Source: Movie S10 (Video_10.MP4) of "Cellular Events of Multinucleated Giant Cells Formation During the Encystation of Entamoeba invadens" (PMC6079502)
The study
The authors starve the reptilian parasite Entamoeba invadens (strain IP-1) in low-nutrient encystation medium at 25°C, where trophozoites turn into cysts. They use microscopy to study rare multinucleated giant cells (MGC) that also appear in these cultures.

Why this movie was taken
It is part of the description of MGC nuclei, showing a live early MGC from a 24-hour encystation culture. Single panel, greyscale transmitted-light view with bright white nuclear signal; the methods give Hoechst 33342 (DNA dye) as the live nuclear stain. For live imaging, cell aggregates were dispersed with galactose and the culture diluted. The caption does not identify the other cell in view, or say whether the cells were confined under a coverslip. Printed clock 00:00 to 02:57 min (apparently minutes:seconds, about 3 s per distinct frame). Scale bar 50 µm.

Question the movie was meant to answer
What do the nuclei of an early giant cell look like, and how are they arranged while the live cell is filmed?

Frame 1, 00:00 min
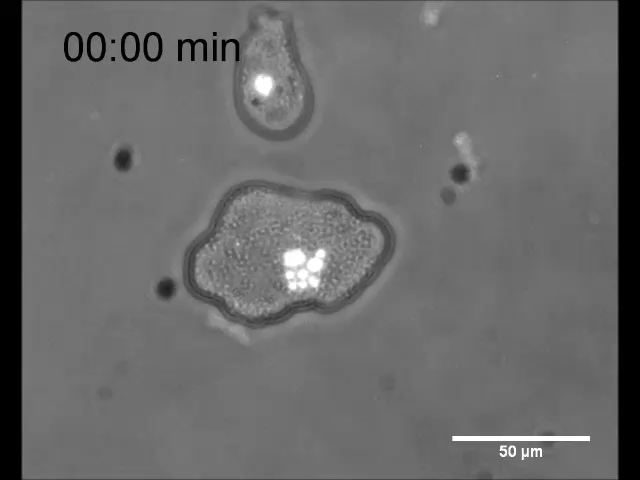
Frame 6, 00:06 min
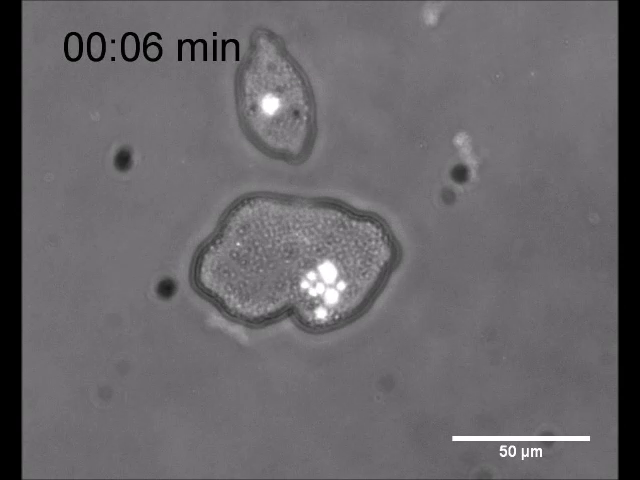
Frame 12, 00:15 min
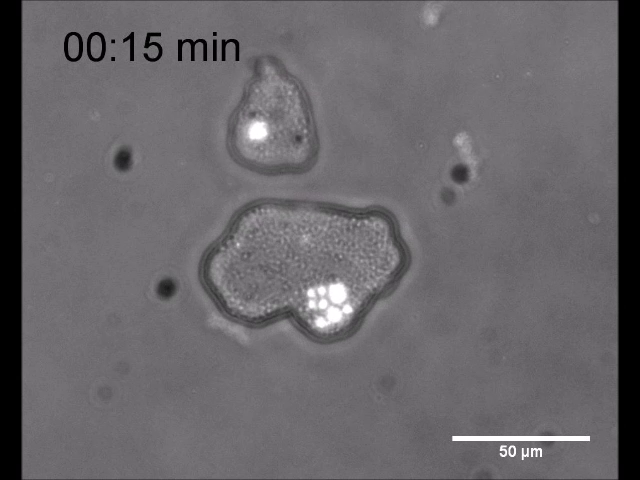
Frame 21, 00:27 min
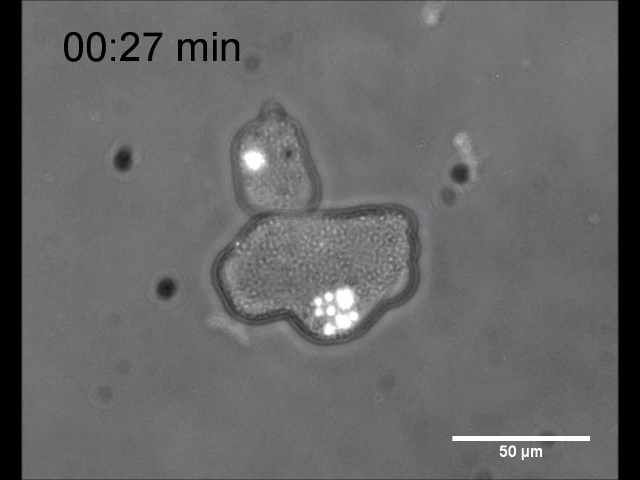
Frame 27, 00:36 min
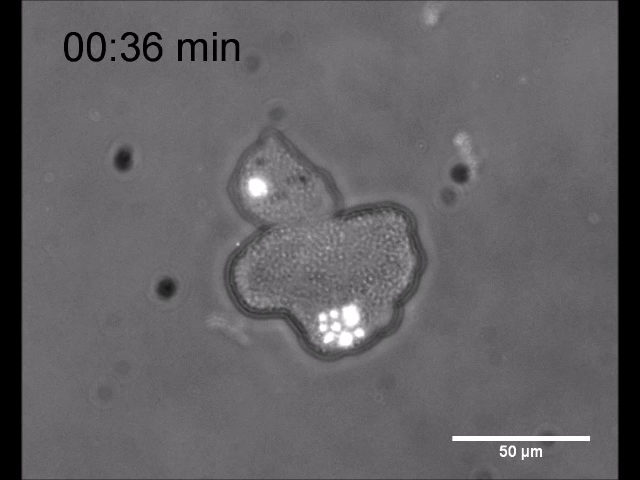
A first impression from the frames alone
One giant cell holds nuclei of three apparent size classes, the largest about as big as the trophozoite's nucleus. Seen: eight stained bodies persist throughout. Six are small (about 3-4 µm), one is intermediate (about 5 µm) and one is large (about 6-7 µm, close to the neighbour's nucleus). The ranking survives every rearrangement, so a brief overlap or focus change is not enough to explain it. Known: Entamoeba nuclei can vary in DNA content, and E. invadens cyst nuclei hold far less DNA than trophozoite nuclei. Inference: nuclei in one cytoplasm may be at different stages of reductive division, for example one undivided polyploid nucleus, one partly divided and six already reduced. They could also come from different partner cells. Either reading implies that a shared cytoplasm does not synchronise the nuclear programme. Saturation prevents any DNA estimate, and a permanently stacked pair could mimic the large body.

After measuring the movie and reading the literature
One giant amoeba cell holds unequal-sized nuclei
One giant Entamoeba cell, filmed for three minutes, keeps one nucleus as large as a neighbouring amoeba's, one in-between nucleus and six small ones; its authors already reported the large-and-small mixture, and why the sizes differ is not tested by the movie.

What the movie cannot test comes first: no nucleus divides, no cells fuse, the DNA signal is saturated, and this is one giant cell in one movie. The cause of the size differences is untested here.

The sizes themselves are real. In 38 distinct frames where all eight bodies separate, the largest is 5.9 µm across, one is 4.7 µm and six are 2.1-2.8 µm. The ranges do not overlap, and the gaps hold at three thresholds. Glare inflates the widths, and stacked nuclei cannot be fully excluded. One neighbour's nucleus, 5.85 µm, matches the largest. But a second single-nucleus cell, entering at the end, has a nucleus of only about 3.7 µm. So the match is to one of two neighbours, and size alone does not reveal a nucleus's stage.

I also asked whether the arrangement hints at ancestry. Four small nuclei stay together from frame 31. The intermediate nucleus and two small ones form a tight group from frame 53, but in frames 31-51 one of those small nuclei lies apart, and earlier all eight share one cluster. The grouping is therefore not evidence of kinship. The giant cell's area is about 2.8 times one neighbour's. Three founders, and twelve eventual nuclei, would suit the paper's slope, but that is arithmetic after the fact on one cell.

The main finding is in the source paper. The movie's title says 'nuclei of different size'; the text describes trophozoite-sized nuclei alongside clusters of small ones, citing this movie; Figure 7B is evidently this cell. Figure 7C adds what the movie lacks: large 24 h nuclei match trophozoites in DNA, and small nuclei at 48-72 h have about half. Both other 24 h cells in Figure 7D look unequal. What the paper leaves unremarked is the intermediate nucleus; a targeted search found nothing on synchrony.

None of three other stained movies repeats the pattern, and none is a 24 h comparison: the 48 h cell shows many small nuclei and no persistent large one, and the others cannot be sized.

The most likely reading is that the large nucleus has not yet divided and the small ones have. The stronger claim, that a shared cytoplasm does not synchronise nuclei, is not established: nuclei that arrived at different times by fusion, or that differed in size from the start, would look the same. Asynchronous nuclei in one cytoplasm are already known elsewhere, for example in Plasmodium (abstract only). Hours of unsaturated imaging of several 24 h cells would decide it.

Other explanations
1. Staggered fusion: the large nucleus arrived late. For: repeated fusion is reported and shown. Against: no fusion here; the neighbour touches and leaves. About 0.4; overlaps with the main account but needs no failure of synchrony. 
2. Pre-existing variation in trophozoite nuclei explains some classes, especially the intermediate. For: two single-nucleus neighbours differ, 5.85 and about 3.7 µm; Entamoeba nuclear DNA varies widely. Against: it does not explain six still smaller nuclei or the paper's time course. About 0.2 as main cause; about 0.35 for the intermediate alone. 
3. Unresolved stacked nuclei. For: widefield, saturation, elongated large body, intermediate about 3 small areas. Against: neither splits in resolved frames 40-128, both round at 53; confocal 24 h cells also unequal. About 0.15 for the intermediate, 0.07 for the large. 
4. Large nucleus made by nuclear fusion. For: reported in week-old cells. Against: 24 h large nuclei have trophozoite-level DNA, not about 4-fold. About 0.05. 
5. Bloom or focus alone: under 0.03, since ranking holds at three thresholds.

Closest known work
Nearest: PMC6079502 (source, opened): same cell, same large/small contrast, match to trophozoite, DNA content. Left over: the intermediate body and any statement on synchrony. 
PMC10543420 (passages opened): review restating various nuclear sizes in early MGC, though it says larger than trophozoite where the source says similar. 
PMC2659751 (passages opened): E. histolytica nuclear division uncoupled from cytokinesis, variable nuclear DNA; not fusion cells. 
PMC2500184 (passages opened): variable nuclear DNA; E. invadens ploidy changes on excystation; not MGC. 
PMC4726151 (passages opened): multinucleation and heterogeneous DNA in E. histolytica; not encystation. 
PMC10470535 (abstract only): asynchronous nuclei in shared cytoplasm of Plasmodium.

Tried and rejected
Three-founder 4/3/1 grouping as lineage evidence: downgraded, because backward tracking shows the trio apart in frames 31-51 and identities jump at four steps. Large nucleus as 'the trophozoite size': narrowed, because the second neighbour is smaller. Hoechst intensity as DNA: rejected, saturated. Two threshold-based cell outlines failed; seeded watershed worked, with the neighbour's contour slightly farther out, which biases the ratio low. Videos 11 and 12 as size controls: weak, nuclei merge and scale and exposure differ.

